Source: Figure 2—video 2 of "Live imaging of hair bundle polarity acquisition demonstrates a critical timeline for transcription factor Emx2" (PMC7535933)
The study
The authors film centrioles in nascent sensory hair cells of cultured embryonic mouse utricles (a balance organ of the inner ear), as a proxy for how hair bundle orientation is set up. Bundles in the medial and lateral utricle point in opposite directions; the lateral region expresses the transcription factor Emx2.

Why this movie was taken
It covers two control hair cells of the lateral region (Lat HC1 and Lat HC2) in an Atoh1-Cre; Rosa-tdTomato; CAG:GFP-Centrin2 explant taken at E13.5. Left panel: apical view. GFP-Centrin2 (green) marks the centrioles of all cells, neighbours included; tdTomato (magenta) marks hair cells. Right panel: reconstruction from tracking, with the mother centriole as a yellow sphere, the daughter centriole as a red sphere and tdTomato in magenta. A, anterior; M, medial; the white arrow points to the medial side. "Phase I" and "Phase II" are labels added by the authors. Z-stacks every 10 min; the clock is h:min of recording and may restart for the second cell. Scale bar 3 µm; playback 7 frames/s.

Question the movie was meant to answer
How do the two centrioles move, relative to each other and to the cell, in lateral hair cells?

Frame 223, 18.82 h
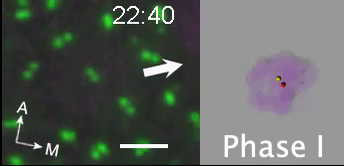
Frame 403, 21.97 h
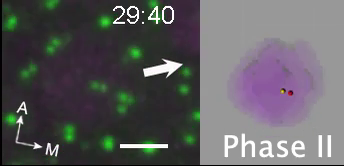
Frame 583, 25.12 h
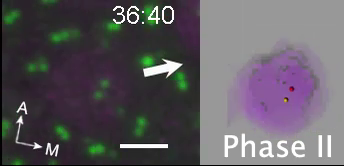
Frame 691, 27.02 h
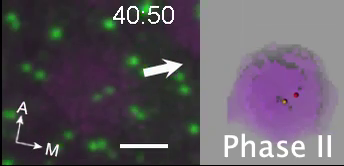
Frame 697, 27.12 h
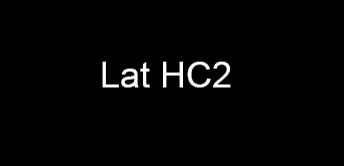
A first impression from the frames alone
The pair closes roughly symmetrically, then both centrioles step medially together. The notes describe a daughter lead followed by a mother step. On the sheets the pair looks more like an extend-contract-advance cycle. Between 26:50 and 28:20 the gap falls from its maximum (just over 1 µm) to about 0.5 µm. The mother moves medially and the daughter laterally by similar amounts, so the midpoint hardly shifts along the medial-lateral axis. Between 30:00 and 31:30 both centrioles then move medially together as the gap reopens. Inference: symmetric closure suggests mutual pulling through an elastic or contractile link, and advance would need one end to release or be captured while the other holds (inchworm-like). The closure near 37:20 gave no mother step, so the cycle is not obligatory.

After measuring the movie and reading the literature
Inchworm motion of centriole pair not supported
In one developing balance-organ cell the two centrioles do close up and then shift together across the image, but the cell outline shifts by about as much as the mother centriole, and a regular inchworm-like cycle was not found in that cell or six others.

A hair bundle's orientation depends on where the mother centriole ends up. The authors say the daughter moves medially first and the mother follows. The first reader saw, in one cell, an even contraction about a fixed midpoint and then a joint medial step, suggesting an elastic inchworm.

What was not tested comes first: linker loss, and 3D tracks. The mechanism is therefore untested in either direction.

The closure is real. Spheres and independently detected GFP spots agree (r=0.96). The gap falls from 1.43 um at 26:50 to 0.54 at 28:20, dips to 0.25 at 29:50 and reaches 1.09 at 31:20. The paper plots it, apparently under the other cell's label.

Evenness depends on how it is measured. Close to the two endpoints the moves match (+0.53 and -0.49 um). In half-hour windows the mother moves +0.48+/-0.12 and the daughter -0.01+/-0.20 relative to the cell mask. Against this, narrow windows in the cell frame keep a daughter retreat of 0.37 um. The pair also turns and its midpoint moves 0.44 um posteriorly.

The joint step appears in 2 of 3 reference frames, raw and neighbour. In the cell frame, the relevant one for bundle position, the mother moves -0.07+/-0.13 um and the daughter +0.31, because the mask itself moves about 0.4 um medially. That mask is noisy, and neighbours move much less, so mask error remains possible. Across the whole episode the mother does gain 0.53+/-0.10 um in the cell frame; the midpoint gain is mostly lost at 37.5 h and partly regained by 40.5 h.

Does it recur? In 0 of 7 cells did the mother advance significantly after closures. Alternating strokes, a looser inchworm, fit 3 of 7 cells, are reversed in 2 and neutral in 2. In Lat HC1 the midpoint moves more during closures than in steady periods, against the reader; in Lat HC2 it moves less, in the reader's favour. The test is weak, with mixed phases and approximate axes.

Tilt in depth may deepen the dips: z-distance panels show spikes near them, but cell identity there is uncertain.

The authors already give daughter-first migration, independent transport, and dragging through rootletin linkers. Elsewhere, split centrioles show disentangled roots and basal bodies move back and forth.

Conclusion, about 60%: a real, already plotted gap fluctuation, in which apparent symmetry and joint advance owe much to endpoint choice and cell motion. The inchworm is not supported, nor excluded.

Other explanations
1. Elastic or contractile link with inchworm advance: about 10%. For: endpoint values near symmetric; some symmetry kept in the cell frame; in this one episode the cell-frame x sequence (mother moves in closing, daughter moves in reopening) is itself what a classical inchworm would do; the authors mention rootletin linkers. Against: this alternation is seen in only 3 of 7 cells and reversed in 2; 0 of 7 show mother advance after closure; the joint step is absent in the cell frame. Independent equal jitter also gives a mean share of one half, so symmetry alone is no evidence of a spring.

2. Independent microtubule transport of each centriole (the authors' first scenario): compatible with everything measured and not separable here from dragging by the daughter.

3. Tilt in z contributing to the dips: about 40% for part of them. For: the paper's z-distance panels contain brief spikes to about 1.4 um near 29.3 h (labelled Lat HC1) and 28 h (labelled Lat HC2). Against: read by eye, cell labels uncertain, z not in the movie.

4. Mask growth or segmentation error faking cell motion: about 25%. For: thresholds differ in the closure window (-0.12 to +0.01 um), the tdTomato centroid disagrees in other windows, and the neighbour field moves only +0.05 to +0.13 um in reopening. Against: every mask threshold moves the same way in reopening (+0.39 to +0.49).

5. Tracking error: about 5%; GFP spots reproduce the gap. A mother/daughter identity swap at the 0.25 um minimum would not be caught by that check.

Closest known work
Nearest: PMC7535933 (source; opened). Same cell, gap plotted, DC-lead/MC-follow, linker-drag idea. It does not state symmetric closure or an inchworm cycle, and my tests do not establish either, so nothing new is left beyond a description of one episode.

PMC5918241 (passages opened): cultured human cells; centrioles split transiently, roots disentangle, linkage mostly below about 1.5 um. Same: changing spacing and a candidate fibre. Differs: not hair cells; argues for independent positioning.

PMC11393834 (review, passages opened): zebrafish floor-plate basal bodies move back and forth before settling. Differs: cell junction contacts, not pair spacing. Its reference list names Lepelletier et al. 2013, 'Auditory Hair Cell Centrioles Undergo Confined Brownian Motion throughout the Developmental Migration of the Kinocilium' (title only, not opened): a lead, not a test.

PMC9597181 (search hit, not opened): review of centrosome cohesion by rootletin linker and KIFC3.

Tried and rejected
Frame-by-frame drift correction: the registration recovered a synthetic shift of 3, -2 px, but neighbour and mask steps did not correlate with pair steps (|r| about 0.1 or less) or with each other, so only windowed averages were used. Neighbour drift during closure is -0.22 um when accumulated and -0.06 when registered directly, so ranges are quoted. Direct registration in reopening gives +0.125, cumulative +0.05.

The 'during closure' correlation in Lat HC1 (r=-0.52, p=0.01) was not used because mother position is part of the gap. One-step shares are dominated by jitter.

Limits of the 7-cell test: the medial cells are not all in comparable phases, Md HC4, 8 and 9 were used over the whole recording, axis directions were set from arrows or approximated, scales are in pixels, masks were not checked cell by cell, and p values are uncorrected. It therefore fails to find a cycle rather than excludes one.

Repeated images (165 of 494 successive pairs) come from playback resampling and were removed; about one time point of clock error remains.

